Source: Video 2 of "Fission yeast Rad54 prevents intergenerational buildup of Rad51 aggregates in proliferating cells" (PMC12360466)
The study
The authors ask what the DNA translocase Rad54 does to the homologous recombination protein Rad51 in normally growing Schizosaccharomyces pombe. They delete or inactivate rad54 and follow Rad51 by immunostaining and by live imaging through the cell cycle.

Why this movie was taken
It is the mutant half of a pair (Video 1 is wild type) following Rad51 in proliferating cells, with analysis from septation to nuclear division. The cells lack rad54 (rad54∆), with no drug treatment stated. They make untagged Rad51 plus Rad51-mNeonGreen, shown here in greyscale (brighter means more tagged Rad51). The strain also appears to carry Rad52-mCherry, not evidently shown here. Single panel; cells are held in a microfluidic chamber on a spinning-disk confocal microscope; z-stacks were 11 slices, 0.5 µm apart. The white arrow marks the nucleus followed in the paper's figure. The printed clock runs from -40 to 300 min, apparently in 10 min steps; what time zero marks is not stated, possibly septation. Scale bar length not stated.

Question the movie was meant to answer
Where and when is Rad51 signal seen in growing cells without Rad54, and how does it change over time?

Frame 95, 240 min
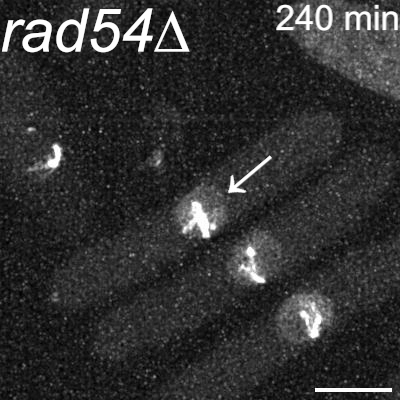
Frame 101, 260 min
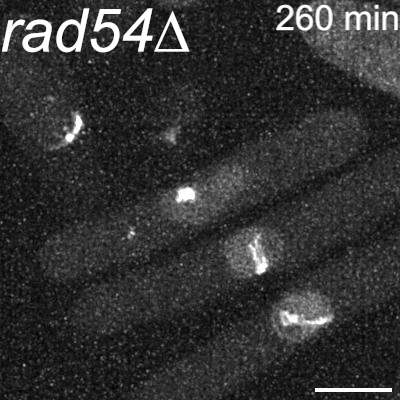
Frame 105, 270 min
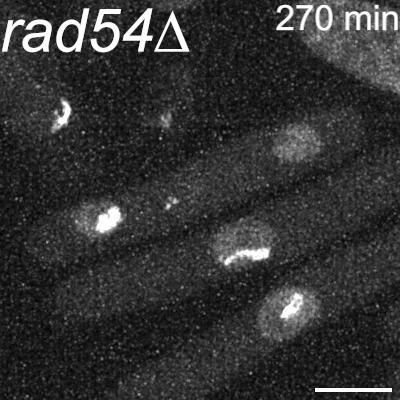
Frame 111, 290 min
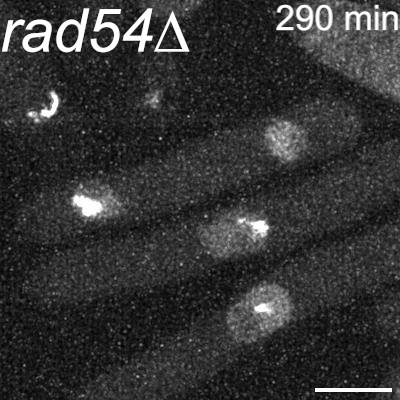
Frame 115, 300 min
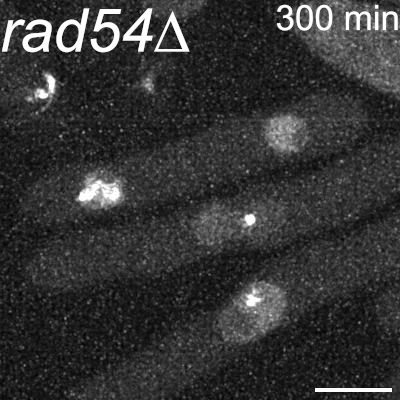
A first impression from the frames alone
One daughter nucleus inherits the whole visible Rad51 assembly. The elongating nucleus holds its Rad51 clump in one half at 260 min. At 270-300 min one daughter has all the visible assembly and the other only diffuse Rad51. No Rad51 thread joins them. One daughter is therefore freed of Rad51 by partitioning, not by removal. If the clump holds unrepaired or joined DNA, that nucleus could also receive unequal chromatin. If it is largely self-assembled protein, this resembles asymmetric aggregate inheritance. This is one division, and a single compact object must go to one side by default, so bias is unproven.

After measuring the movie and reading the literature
One daughter nucleus gets the whole Rad51 clump
In the one complete division filmed, a fission yeast cell lacking Rad54 passed its whole visible clump of the repair protein Rad51 to one daughter nucleus and none to the other, as the source paper's own figure already shows for a related mutant.

What could not be tested comes first. The movie has one completed division with a Rad51 assembly, no DNA or spindle-pole marker, and a saturated clump. It cannot show side bias, chromatin content, Rad51 mass balance or what becomes of each daughter.

What is seen is clear, in 1 of 1 divisions. During G2 Rad51 forms one connected assembly in the nucleus. At 260 min the stretched nucleus has a dot in one half and only diffuse signal in the other. From 270 to 300 min one daughter has 422-642 bright pixels and the sister 0-29. The same cell's earlier division, before Rad51 assembled, is the control: neither daughter had bright pixels through 0 min. The sister has no focus beyond what those earlier daughters show. No Rad51 thread joins the nuclei. In wild type no assembly reaches mitosis in the arrowed cell and the daughters are equal.

Some measurements cut the other way. The sister is brighter overall than the earlier daughters at matched times, so she may hold some dispersed Rad51 released from the clump. The bright sum halves at 260 min and recovers in the inheriting daughter; compaction, saturation or loss could each do this. Nuclear areas differ by only 7-11%, but the earlier division differs by up to 38% on the same measure, so equal chromatin is not shown. 'Freed by partitioning, not removal' is therefore kept only for the surviving clump.

The best reading is passive: one object has to go to one side. Joined or missegregated DNA, and protein detached from its lesion, stay open. RPA accompanies Rad51 in most mutant nuclei, which favours a DNA link but does not prove one for this body.

The finding is essentially in the paper. Fig 5C outlines both daughters of a rad54-ts cell; one has the body, the other has none comparable and divides. The text reports 12 of 26 null cells dividing with Rad51. Only sidedness is uncounted, and the figures of this very cell stop at 260 min. Fission yeast CTP-synthase filaments and Hsp104 aggregates behave alike. Repairless broken minichromosomes instead give Rad52 foci in both daughters, so counting sidedness in many rad54-mutant divisions with a DNA marker would be informative.

One lead remains: the assembly shrank to a dot in 2 of 2 nuclei entering anaphase, but a third nucleus also shrank without visible division. I hold that at 0.2.

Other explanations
1. Directed inheritance (old pole or old end). For: none. Against: unbiased side in the two comparable cases. Untestable here (n=1). About 0.05.
2. Joined or missegregated DNA travelling with the clump. For: the paper finds 7.7% unequal and 3.8% bridged divisions, and its 'unequal' example has the dot in the larger nucleus. Against: no Rad51 thread, no gross size difference; but the area test is weak and one chromosome would be missed. About 0.15-0.2.
3. Mainly self-assembled protein detached from its lesion. For: all-or-none behaviour; repairless broken minichromosomes give Rad52 foci in both daughters; text says only one-third of filaments overlap RPA. Against: RPA accompanies Rad51 in most nuclei, resection and mediator dependence. About 0.2, compatible with passive inheritance.
4. Sister's assembly missed by focus or display. Against: same measure over four time points, no focus by max/median; z-stacks taken, though projection of the video is inferred. About 0.02.
5. Sister received part, then it dissolved. For: bright area halves at 260, and sister is brighter than earlier daughters. Against: her half was already diffuse at 260; 10-min sampling. About 0.1.

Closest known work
Nearest: PMC12360466 (source, opened), Fig 5C, same event in rad54-ts. Left as new: only the after-division frames of this one null cell, and no new principle.
PMC4232767 (opened): CTP-synthase filaments in fission yeast; nuclear ones detectable in one daughter; cytoplasmic ones one-sided or strongly unequal in 99.5% (n=358), side 49.4 vs 50.6% (n=178). Differs: metabolic enzyme.
PMC4061010 (opened): fused Hsp104 aggregates in fission yeast inherited by one daughter, segregation unbiased. Differs: cytoplasmic misfolded protein.
PMC10123110 (opened): unrepaired broken minichromosome in fission yeast, Rad52 foci in BOTH daughters. Differs: two-sided.
PMC10216663 (opened, passages): budding yeast srs2 rad54 mutant, mitotic bridges and death; no one-sided inheritance in the passages read.
Kaye 2004 (co-segregating broken sisters): not opened, known through the source Discussion.

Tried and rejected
Lagging Rad51 fragment: unlikely, specks outside the nucleus existed before mitosis. Residual focus in the sister: none by max/median, though she is brighter overall. Equal chromatin from nuclear area: dropped as evidence, since a normal-looking division gives up to 38% difference by the same measure. Mass balance: dropped, saturation. Neighbour as a second division: incomplete. Shrinkage as specific to mitosis: not established, a third nucleus shrinks without visible division. Wild type as repeat: no assembly at mitosis. Pole bias and daughter fate: not testable.

